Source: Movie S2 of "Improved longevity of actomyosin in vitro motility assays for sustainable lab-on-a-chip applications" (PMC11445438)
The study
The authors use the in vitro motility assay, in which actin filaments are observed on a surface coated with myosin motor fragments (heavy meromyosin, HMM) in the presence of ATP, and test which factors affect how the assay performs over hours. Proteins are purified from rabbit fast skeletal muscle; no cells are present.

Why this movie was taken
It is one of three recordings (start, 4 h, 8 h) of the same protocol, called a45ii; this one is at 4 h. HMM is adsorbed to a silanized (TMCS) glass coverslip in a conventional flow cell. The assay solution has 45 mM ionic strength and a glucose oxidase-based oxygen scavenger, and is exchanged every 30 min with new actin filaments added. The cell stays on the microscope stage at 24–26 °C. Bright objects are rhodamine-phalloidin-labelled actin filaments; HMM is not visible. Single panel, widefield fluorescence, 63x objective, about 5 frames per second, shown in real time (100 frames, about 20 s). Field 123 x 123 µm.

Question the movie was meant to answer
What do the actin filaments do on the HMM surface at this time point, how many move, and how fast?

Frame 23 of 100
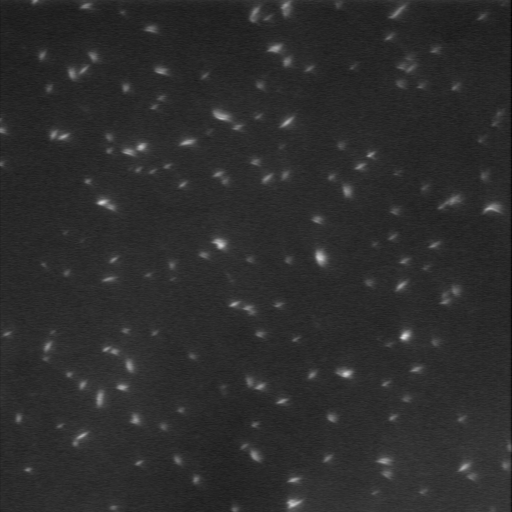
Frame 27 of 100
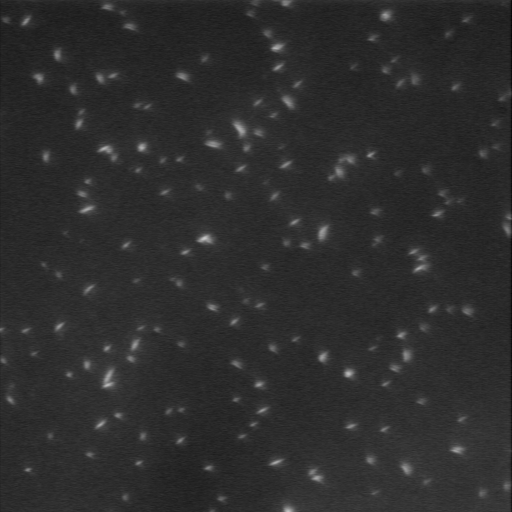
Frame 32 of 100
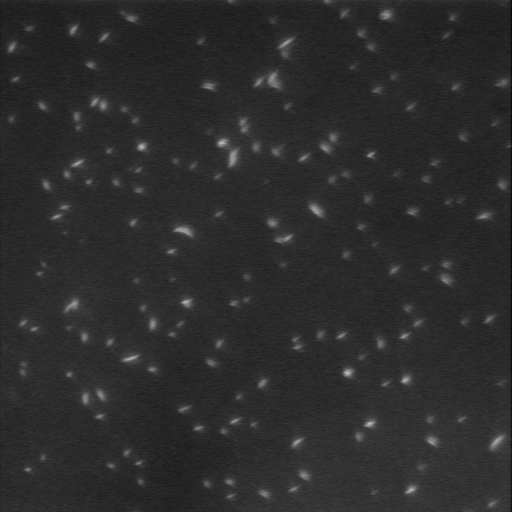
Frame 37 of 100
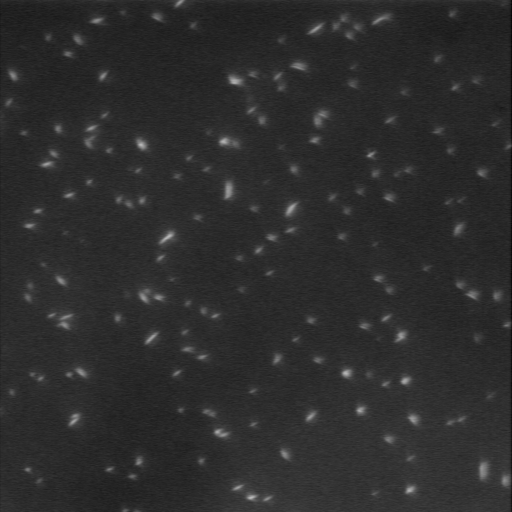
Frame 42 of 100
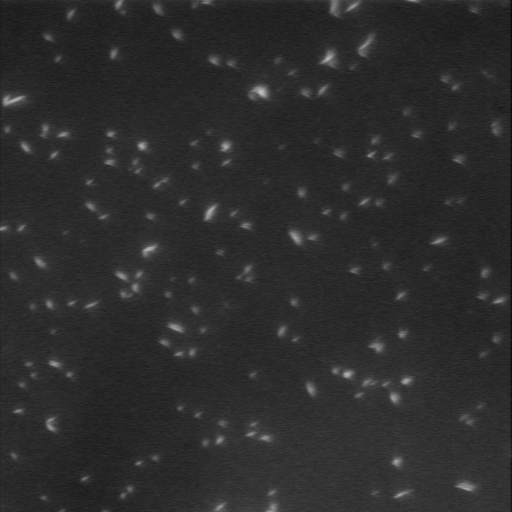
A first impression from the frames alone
One filament stays slow for many seconds over fresh surface and keeps crumpling, as if it carried its own brake. Seen in the frames: after release at about 4.5 s this filament makes only about 4.5-5.5 µm/s through frames 40-62, while equally bright neighbours make 6.5-7 µm/s over adjacent glass. It almost halts at frames 63-68 and leaves again. If I keep its identity through the row of short filaments at frames 73-77, it creeps at about 3-4 µm/s through frames 78-91, with V, S and C shapes. The contact sheets show no later bright object held at its original pin site. Established: an inactive head holding actin acts as a load and can buckle a filament whose front is held. Inference: a surface site would be left behind, so a brake that travels suggests a detached or poorly anchored inactive head, a damaged or decorated stretch of actin, or a thin bundle. The upper-left filament released near frame 90 ran at once at about 7 µm/s, so being pinned does not by itself leave drag.

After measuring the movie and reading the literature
One actin filament stays slow wherever it goes
On a surface of muscle motors, one actin filament that broke free from a pinning spot kept travelling at roughly 55-75% of normal speed for about 14 seconds, while other bright filaments ran at full speed and four that had stalled elsewhere recovered within about a second; why it is slow is not known.

First, the limits: motors are invisible, this is one filament, and the other movies were too crowded to test recurrence. The cause is therefore untested.

What is seen holds up. In this assay most bright filaments glide at about 7 µm/s. One about 5 µm long sits curled at a pinning spot until frame 23, leaves, and wanders left, down, right and back down-left for some 14 s. In the three stretches where it is tracked cleanly it averages 5.0, 4.3 and 3.9 µm/s, and no 2-s window exceeds 5.3. It is 1 of 32 bright travelling filaments or tracks, and the only one slow in every stretch; 25 of the other 31 have medians of at least 6.3. Three close matches in length and brightness run at 7.1-7.3. The two places where short filaments touch it are resolved by eye, with brightness conserved.

Is the hindrance on the filament or on the glass? Other filaments crossing its path have median speed 6.15, and 5 of 5 passers kept moving at its worst stall site. Four filaments that stalled elsewhere regained about 7 µm/s within 2-5 frames, so pinning does not by itself leave drag. Brightness per length is ordinary, which disfavours a doubled bundle. It is slow even in some straight frames.

Several results pull the other way. It briefly reaches 6-7 µm/s (frames 30-32, 45, 61). Its speed falls as it shortens, as expected for separate encounters with surface pins. By a skeleton measure its crumpling, 29% of frames, is more than in close matches (11-25%) but within the range of other fast tracks (0-56%), so 'keeps crumpling' is real but not shown to be special. The passers at the stall were all shorter, and 1.4 µm is coarse against the size of one motor. Dim filaments were not checked for the same behaviour, and at least one candidate exists.

I therefore put filament-borne hindrance at about 60%, with a carried inactive HMM head about 25%, and a run of surface pins at about 30%.

The parts of the source paper I read, and Fig. 5, give only averages; Fig. S9 was not opened. Strong-binding myosin that causes pauses (PMC5524339), filament cargo that causes halts (PMC3578877) and fixed pins (PMC12056559) are known. This is a single unprovoked case of a known kind. Sparse HMM labelling, watching whether motor signal leaves with freed filaments, would decide.

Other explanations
1) A run of independent encounters with surface-bound dead heads, about 30%. For: stalls are episodic, other filaments stall at fixed sites, brief full-speed runs occur, and a passer 1 µm away need not touch the same molecule. Against: closest matched filaments travel 35-52 frames without a comparable run; target is slow also when straight. 2) Damaged or modified actin, about 15%, within filament-borne. For: moves with the filament. Against: no break seen; bleaching of target against neighbours not measured. 3) Aggregate, short cross-linked fragment or antiparallel bundle, about 20%, within filament-borne. Full doubling is disfavoured: 1,670-1,990 intensity units/µm against 1,704-1,970 in the matched three; a short attachment is not excluded. 4) Measurement artefact or identity swap, about 5%: bending lowers centroid speed and the end-tracking check is noisy, but slowness also appears in straight frames and within each unbroken stretch. 5) Motor-poor patch or other, about 5%: passers within 6 px have median 6.15 µm/s.

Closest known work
Nearest: PMC5524339 (passages opened): a trace of strongly binding G680V myosin on the surface gives intermittent sliding with long pauses, and NEM-S1 in solution halts filaments. Same: strong-binding heads as brakes, on the surface or on the filament. Differs: added on purpose, moving phases of constant raised speed. PMC3578877 (passages opened): cargo on filaments lowers motile fraction and, by temporary halts in one of two experiments, average speed, while smooth-run speed changes little. Same: filament-borne hindrance. Differs: known added cargo. PMC12056559 (passages opened): simulated filaments pinned at one end, with inactive motors cited as pins; the pin is fixed. PMC6494787 (passages opened): removing dead heads; keeps only tracks with CV below 0.2, which would discard erratic filaments. PMC11445438 (source, opened in part): 1-10% inactive heads can stop sliding. Left as new: only a single unprovoked filament with lasting slowness among matched fast ones; no new mechanism.

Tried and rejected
Slow patch of surface: not supported by passers, though the test is coarse. Doubled bundle: brightness per length not raised. Pinning always leaves drag: no, four stalled tracks recover. Identity swap: not seen. Unusual crumpling as a separate claim: not supported by the skeleton measure. A slow class: 30 of 246 moving tracks fall in the 2-5 µm/s band; bright ones other than the target are stalled-and-released or stalled, but dim ones were not inspected and at least one (frames 14-29, median 3.8, 90th percentile 5.0) could be persistently slow. Locating the braked point: too noisy. Stricter threshold on MOESM2: no tracks.

